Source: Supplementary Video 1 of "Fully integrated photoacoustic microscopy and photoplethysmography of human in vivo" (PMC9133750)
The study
The authors build one instrument that combines photoacoustic microscopy (PAM), which images blood vessels, with photoplethysmography (PPG), an optical signal generally attributed to blood volume change, and record both from the fingers of healthy human volunteers.

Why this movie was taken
It is part of the feasibility test, with no arm cuff described. Left: label-free cross-sectional PA B-mode image of a finger (532 nm pulsed laser; black-red-yellow-white colour scale, brighter for stronger PA signal, mainly from haemoglobin in vessels). X is lateral, Z is depth (downward). Labels mark skin and blood vessels; yellow arrows mark the five vessels tracked by the axial position of their maximum signal. Scale bar 100 µm. Right: a plot against time (0-20 s) of PA axial position (red, µm; probably the average of the five vessels) and PPG amplitude (blue, V); it is empty at the start. Images and PPG were each acquired at 50 per second, in alternation; the printed clock runs from 0.00 to 19.96 s.

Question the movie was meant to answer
Do the imaged vessels change position over time, and how does any change compare with the simultaneous PPG signal?

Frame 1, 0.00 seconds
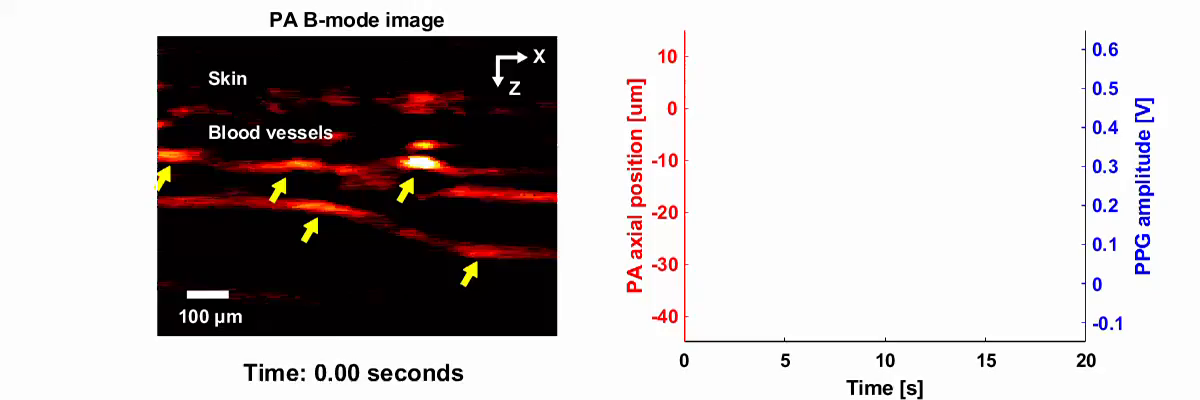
The dermis of a living finger is being imaged through the red cells in its small vessels: haemoglobin absorbs the 532 nm pulses, warms and expands slightly, and emits ultrasound whose arrival time gives depth. The patchy shallow layer is skin, where epidermal melanin probably contributes to the signal. Beneath it, some vessels run along the section as long strands, while the compact, brightest one may cross the section or bend through it. Two of the five marks lie on the same deep, sloping strand, so they may follow one vessel rather than two. Brightness also depends on focus and vessel orientation, and a single wavelength cannot separate arterioles from venules.

In fingers generally, each heartbeat sends a pressure wave through the digital arteries, briefly adding blood and swelling the tissue, while breathing and sympathetic control of vessel tone shift blood volume more slowly. The PPG should follow these changes optically. The experiment asks whether the marked vessels move in depth along with it, as they might if pulsing arteries push the surrounding dermis. Small finger movements or changes in contact could also displace them.

At 0.00 s the vessels are blood-filled and set at different depths, giving a starting anatomy. Both traces are empty, so this frame shows neither pulsation nor cardiac phase.

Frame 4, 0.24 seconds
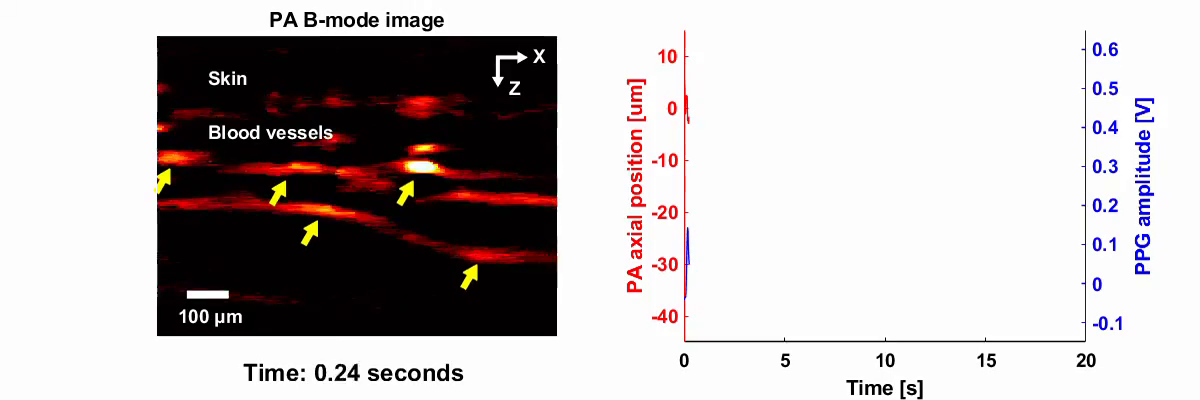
The finger tissue shifts slightly within the first quarter second, while the PPG makes a quick rise and turns over. The PPG climbs from just below zero to about 0.14 V by 0.16 s, then drops to about 0.05 V by 0.24 s. An upstroke this fast suits the arrival of a systolic pressure wave in the finger, although one partial wave cannot establish a heartbeat rhythm.

The marked vessels move deeper together by several micrometres, as the position trace falls from about +2.5 to −2.5 µm. The skin layer moves the same way, and the spacing between vessels barely changes. No vessel visibly widens. This favours bulk displacement of skin and dermis over swelling of each small vessel. Earlier finger imaging attributed such motion to arteries pulsing beneath the imaged layer (PMC8259315). But an artery swelling below should lift this tissue, whereas it sinks, so the push may arrive late or from another side, or the finger may simply have moved. The position is still low as the PPG falls, so any lag between them needs more cycles to judge.

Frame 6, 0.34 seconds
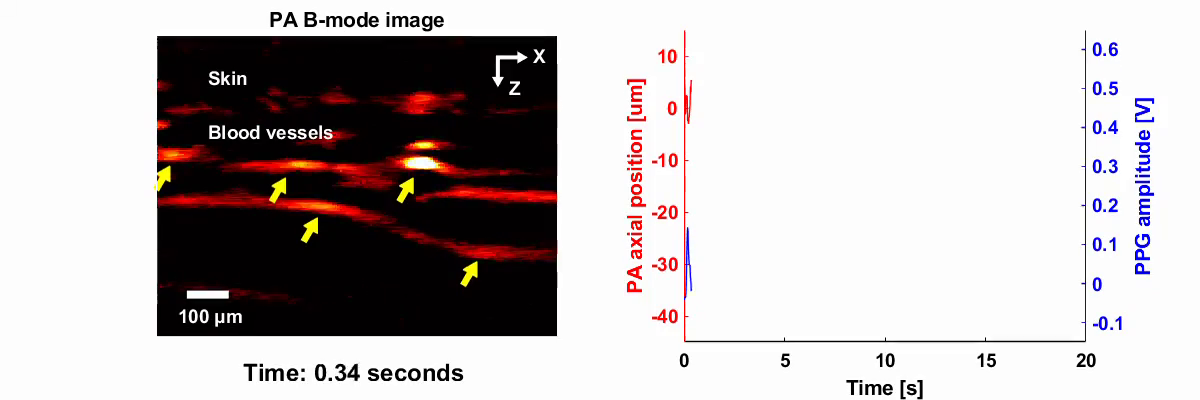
The finger tissue now moves back toward the surface while the PPG signal drains away. The five marked points rise together by about 8 µm in 0.1 s, from about −2.5 to +5.5 µm on the position trace, as the PPG falls from about 0.05 to −0.02 V after a brief shoulder. If the PPG peak was systolic filling, the fall fits blood running off into the veins as arterial pressure falls, and the rise could be elastic recoil of the dermis or a late lift by arteries pulsing below it. The shoulder could be a reflected wave or the dicrotic feature, but one sample of it cannot decide.

The skin layer rises with the vessels, whose spacing and apparent thickness hold, so bulk displacement remains the better reading than swelling of each vessel. So far depth and PPG run oppositely: the vessels sank around the PPG peak and rise during its fall. However, they overshoot their earlier +2.5 µm level, so recoil alone may not suffice; a delayed pressure effect or small finger movement could add to it.

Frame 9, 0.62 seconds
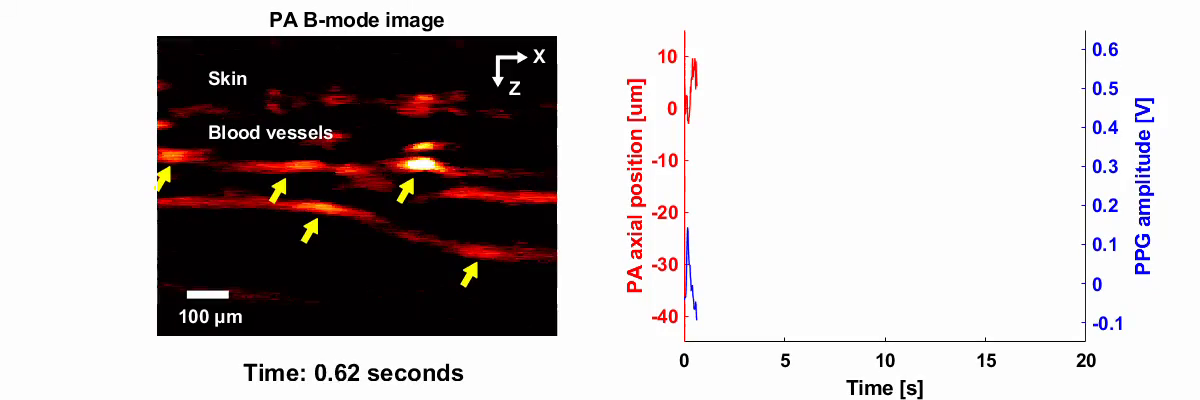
The finger is still emptying in what looks like diastolic runoff, but the dermis has stopped rising. The PPG falls more gradually than just after its peak, from about −0.02 to −0.09 V with small bumps. That slowing decay suits blood draining through the microcirculation into veins once arterial inflow wanes. The PPG ends below its first sample, so the recording probably began with an upstroke already under way.

The vessels continue toward the surface to about +9.5 µm by 0.42 s, waver there, then settle back to roughly +5 µm as the PPG keeps falling. The opposite relation suggested earlier therefore does not hold through this later phase; a delay in tissue motion, or a small finger movement, could explain the mismatch. The vessels share this rise and return with little change in spacing or thickness, still favouring bulk dermal displacement. The finest wobbles may partly be peak-tracking jitter. Without a second PPG upstroke, neither beat period nor lag can be measured.

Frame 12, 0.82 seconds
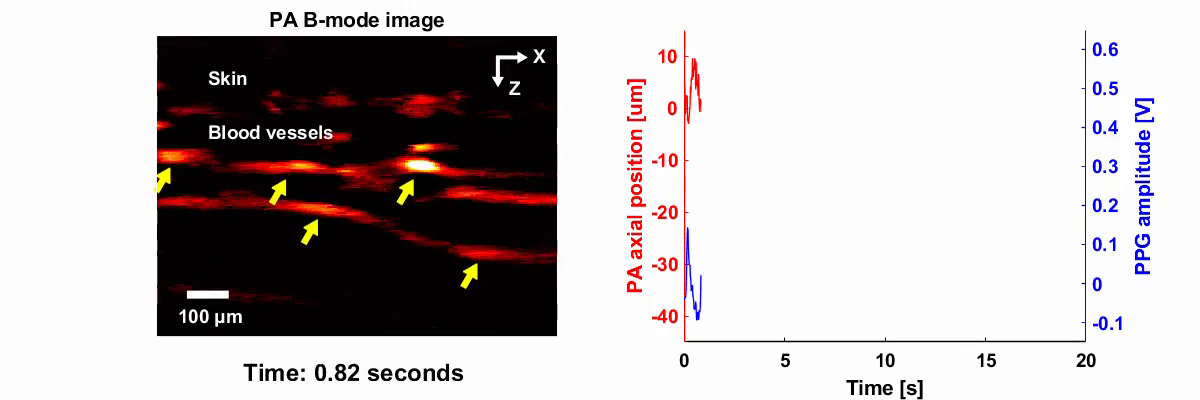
The finger's blood volume reaches its low point and then refills as a second pulse apparently arrives. The PPG levels off near −0.09 V around 0.72 s, then climbs steeply to about +0.02 V by 0.82 s. Slow runoff followed by abrupt filling strengthens the heartbeat reading. Matching the two upstrokes suggests a beat of very roughly 0.75 s, near 80 per minute, but the second peak has not yet appeared.

The vessels keep sinking, unevenly, from about +5 µm to near zero, their spacing and thickness essentially unchanged, so the dermis still appears to move as a unit. They again sink during filling, as in the first beat, but this descent began before the PPG upstroke, so the new pulse cannot have started it. That weakens the earlier reading of the surfaceward rise as simple recoil: a delayed rise after the first pulse, now subsiding, fits about as well. Small finger movement remains possible.

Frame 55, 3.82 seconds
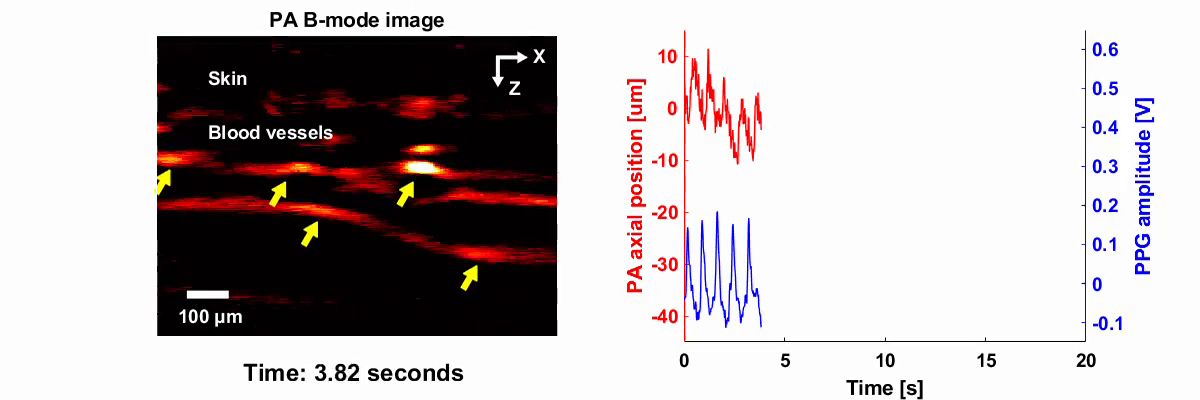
The finger's circulation is now clearly pulsing: the PPG has peaked five times, roughly 0.7-0.8 s apart, matching a heart rate near 80 per minute. Each beat has a steep filling upstroke and slower runoff.

The dermis moves at the same rhythm, which makes the heartbeat its likely driver and random finger movement a poor explanation for the repeating part. Each cycle is lopsided: the vessels sink raggedly for about half a second, lie deepest near or 0.1-0.2 s after the PPG peak, then jump surfaceward about 0.25-0.35 s after it and crest soon after. A mirror image of the PPG would drop fast and rise slowly, so this looks like a delayed response rather than an inverted one. The delay is too long for pulse travel within a finger alone; a slow mechanical response, or motion reaching the finger from the arm or body, is likelier.

Beneath the pulsation, the tissue settles deeper: crests fall from about +10 to +3 µm, without a matching PPG decline. Breathing or relaxing contact could cause this. Vessel layout and spacing persist, still favouring bulk displacement.

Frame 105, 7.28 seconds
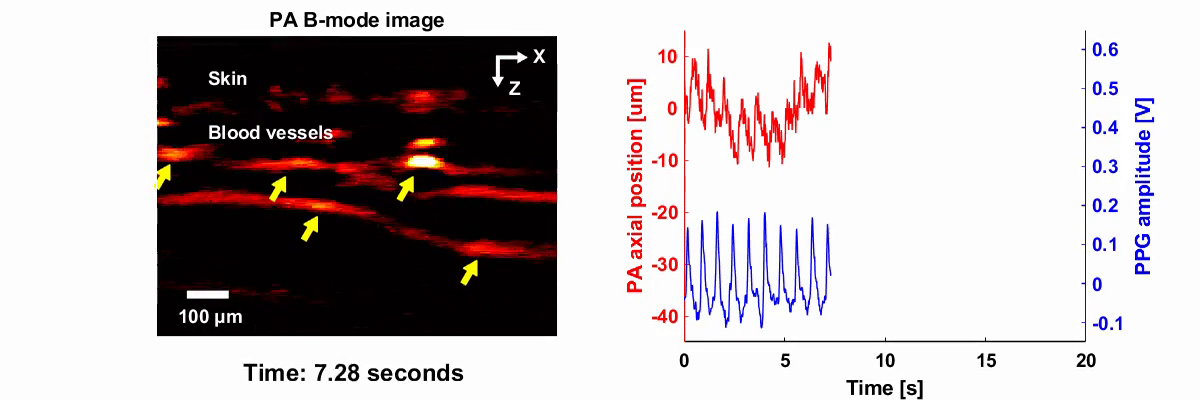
The heart keeps a steady pulse going into the finger while the dermis makes a slow swing back toward the surface. Five more PPG peaks arrive about 0.8 s apart, near 76 beats per minute. Under the pulsation, the vessels stay deepest until about 5 s, dipping to roughly −11 µm, then rise to crests near +10 to +12 µm. The earlier settling has therefore reversed, so steadily relaxing contact no longer explains it. Breathing, passed through the arm or through venous filling, is plausible for a swing lasting several seconds, but slow hand movement would look similar and one cycle proves neither.

The PPG has no comparable baseline swing; its troughs only become somewhat shallower after about 4.5 s. Skin and vessels have shifted together with their layout kept, so the tissue carries them.

As the tissue rises, its surfaceward jump comes earlier in each beat: about 0.35 s after the PPG peak near 4 s, 0.25, then 0.15 s, and within 0.1 s of the peak near 7 s. The delay is therefore not fixed, and its orderly shortening suggests it is tied to whatever drives the slow swing.

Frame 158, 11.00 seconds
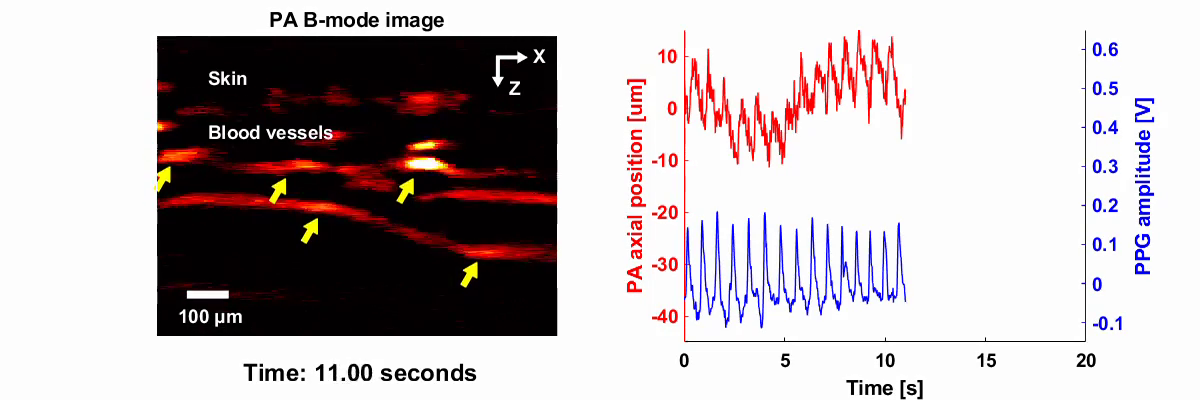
The heart keeps driving the finger, but slightly faster and with smaller PPG pulses. Five more beats arrive about 0.7 s apart (near 84 per minute), each swinging from about −0.05 to +0.14 V, against roughly −0.1 to +0.17 V early on. A modest sympathetic shift could both quicken the heart and tighten finger vessels, and breathing could also contribute. A small secondary bump near 8 s does not delay the next beat, so a reflected wave or slight movement is likelier than an extra heartbeat.

The slow swing carries the dermis to its shallowest, with crests near +15 µm around 8.7 s, then begins to reverse. That suggests a cycle of roughly 8 s, compatible with slow breathing or a vasomotor rhythm. The brightest vessel and the skin above it have also slid sideways by roughly 5 µm since about 5 s, so the tissue is not moving in depth alone and finger movement contributes.

The near-coincidence of surfaceward jump and PPG peak lasts through the beat at 9.25 s. The delay then returns to about 0.2-0.25 s as the tissue turns back down. Vessels and skin still move together in depth, their spacing essentially preserved.

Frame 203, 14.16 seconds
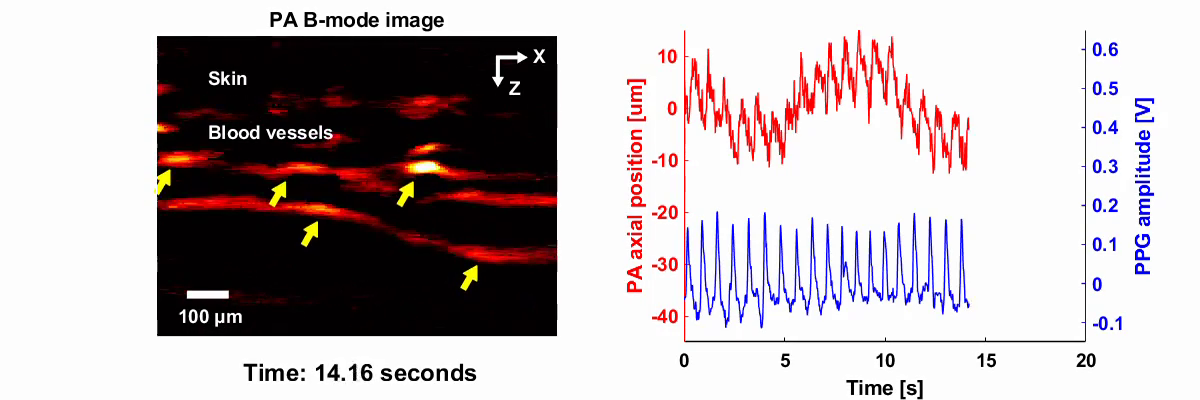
The finger's pulse returns to a slower, stronger pattern while the dermis sinks again. Four more PPG beats arrive about 0.78 s apart (near 77 per minute), each swinging from about −0.06 to +0.17 V, so the faster, smaller pulses were temporary.

Vessel crests fall from about +14 µm near 10.3 s to about −1 µm, with troughs near −12 µm, much like the low spell around 3-5 s. The slow cycle therefore looks nearer 9-10 s than the 8 s I suggested. The heart slowing and PPG pulses growing as the tissue deepens make hand movement alone less likely. Slow breathing or a vasomotor wave near 0.1 Hz could link all three, but fewer than two cycles are visible.

The long delay of the first low spell is back: in all four beats the vessels sink most of the way before the PPG upstroke and jump surfaceward about 0.25-0.3 s after its peak. Filling seen by the PPG thus cannot start that descent, and timing again goes with the slow swing. Skin and vessels still keep their spacing. The bright vessel's shallower neighbour dims, probably from a slight section or focus shift.

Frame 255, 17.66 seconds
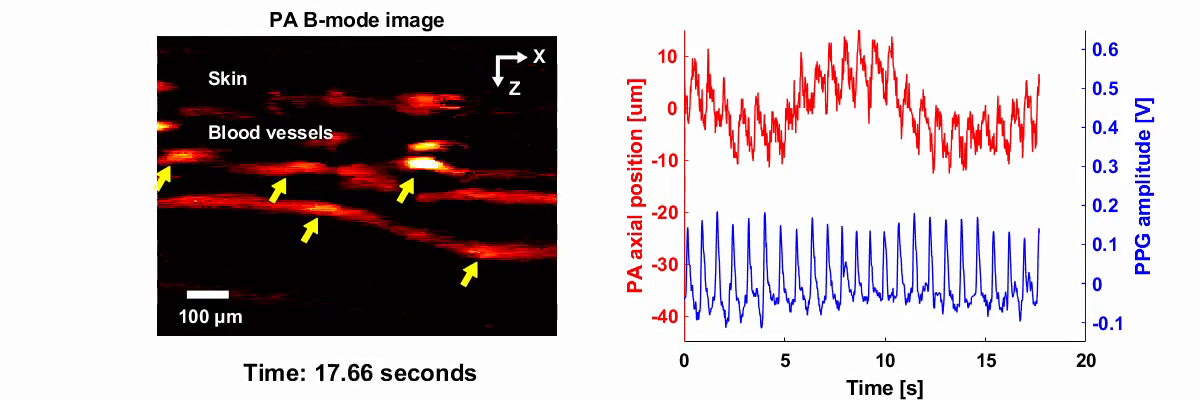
The finger seems to be entering its slow swing a second time, as the vessels and skin drift back toward the surface, with crests rising from about −1 to +6 µm. PPG peaks shrink from about 0.17 V to 0.12-0.14 V, and the beat interval shortens from about 0.8 to 0.7 s. This resembles 5-10 s, so the slow dermal motion is probably physiological in part. A sympathetic wave that constricts finger vessels and quickens the heart could produce the pairing. So could slow breathing, which this recording cannot separate from it. But the pulses have already shrunk by 15.4 s, while the tissue is still deep, so pulse size and depth are only loosely paired.

Small secondary PPG bumps reappear, one about 0.3 s after the beat near 17 s. Stronger wave reflection from tightened vessels could explain them, but movement could too.

The surfaceward jump again comes earlier beat by beat, from about 0.2 s after the PPG peak to coinciding with the upstroke, as it did on the first upward swing. The cardiac delay therefore follows the slow cycle. Vessel spacing persists. The bright vessel's neighbour brightens again, supporting a reversible section or focus shift.

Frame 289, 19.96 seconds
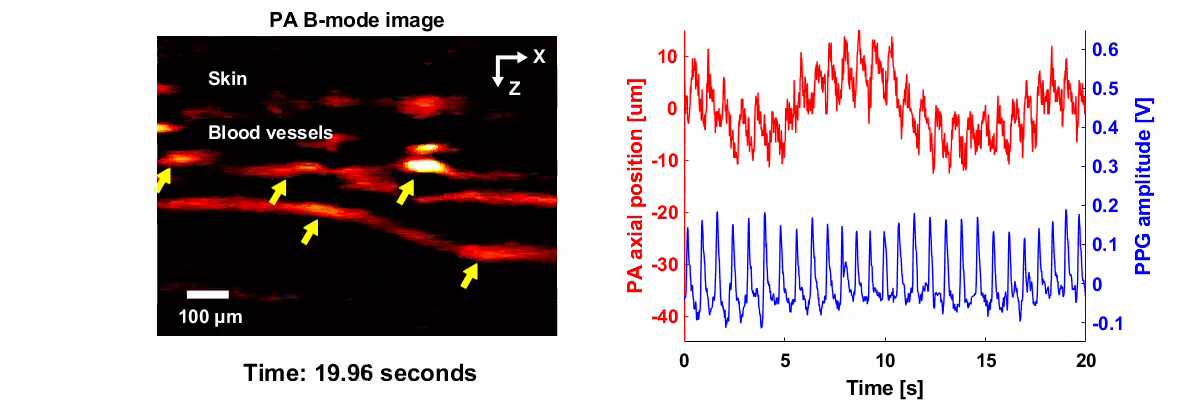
The heart keeps a quick rhythm, with beats about 0.6-0.7 s apart, but its pulses in the finger grow again: PPG peaks climb from about 0.14 V to 0.18-0.19 V while the dermis remains fairly shallow. The PPG troughs rise too, so its whole baseline lifts slightly. This further weakens the pairing of shallow tissue with small PPG pulses. A single vasoconstrictor wave now explains less, though constriction may ease before the heart slows; breathing or changing contact also fit.

The vessels crest near +11 µm around 18.4 s, then lower crests follow. This second high spell comes about 10 s after the first, but the recording ends before another full swing. In these last beats the vessels jump surfaceward with or slightly before the PPG peak, so the delay has moved by about 0.4 s from its longest, more than half a beat.

Over 20 s, the vessels do move at the heartbeat rhythm, on top of a slower drift of uncertain origin. Skin and vessels move as one in depth, so bulk displacement fits better than widening of each vessel. Because the delay shifts so far, a fixed push from arteries below cannot explain it all, and position is not a simple copy of PPG.

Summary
Each heartbeat sends a pressure wave into the finger, and the dermis, with its blood-filled vessels, shifts by micrometres. The PPG shows steep filling and slower runoff, with beats about 0.7-0.8 s apart. From the first beats, the vessels move at the same rhythm, roughly 10 µm per beat: they sink slowly, often before or around the PPG upstroke, then jump surfaceward. Beneath this runs a slower swing: the tissue is deep around 3-5 s, shallow around 7-10 s, deep again around 12-15 s, then shallower by 18 s. Skin and vessels move together with their spacing held within a few micrometres, so the tissue moves nearly as a block relative to the probe, pushed by arteries outside the section or carried by motion of the whole finger with each pulse. It also slides sideways by several micrometres, which favours some finger movement. PPG pulses shrink and quicken around 8-10 s, recover by 11-14 s, shrink again from 15.4 to 17 s, and regrow by 20 s. Breathing, vasomotor control and hand movement remain possible causes of the slow changes.

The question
The vessels do change position, clearly: the average trace spans roughly +15 to −12 µm, with pulsatile steps repeating at the PPG rhythm, evident by 3.82 s and throughout the 19.96 s trace. The comparison is answered partly. Both signals share a dominant rhythm near 1.3 Hz, but their phase drifts smoothly: the surfaceward jump follows the PPG peak by about 0.25-0.35 s in the deep spells and comes within 0.1 s of it near 7-9 s and 17-19 s. The slow swing, obvious at 14.16 s, has only a weak counterpart in the PPG baseline. Shared rhythm supports a cardiac driver, and earlier finger imaging attributed similar motion to arteries pulsing beneath the section (PMC8259315). Without respiratory, ECG or motion recordings, this movie cannot confirm that mechanism. Widening of individual vessels is not resolved: apparent thickness does not follow the PPG clearly.

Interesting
First, the delay between PPG and dermal motion is not random from beat to beat. It lengthens as the tissue sinks and slows with the heart, and shortens as the tissue rises, over about 10 s, moving by some 0.4 s. That seems too much for pulse travel time in a finger to vary, so two sources of motion may combine, such as local arterial swelling and cardiac recoil of the arm or body. I am confident of the drift, not its cause. ECG, an accelerometer on the finger and paced breathing would test it.

Second, PPG pulse size changes over similar times but pairs only loosely with depth: the pulses shrink before the tissue rises near 15 s and regrow while it stays shallow near 20 s. In slow-paced breathing, thumb pulse amplitude lagged heart-rate changes by about six beats (PMC6774289), so loose pairing does not exclude a breathing or sympathetic wave. A respiration belt and recordings of several minutes would help.

Third, in the kymograph the upper vessel brightens from about mid-recording. It is the tail of the marked vessel nearest one edge, whose total signal stays nearly constant while its tail brightens, so sideways or section drift, not more red cells, is the likely cause. A spot at that same edge, already faintly present at the start, brightens over the same time. Repeated volumetric imaging would decide.

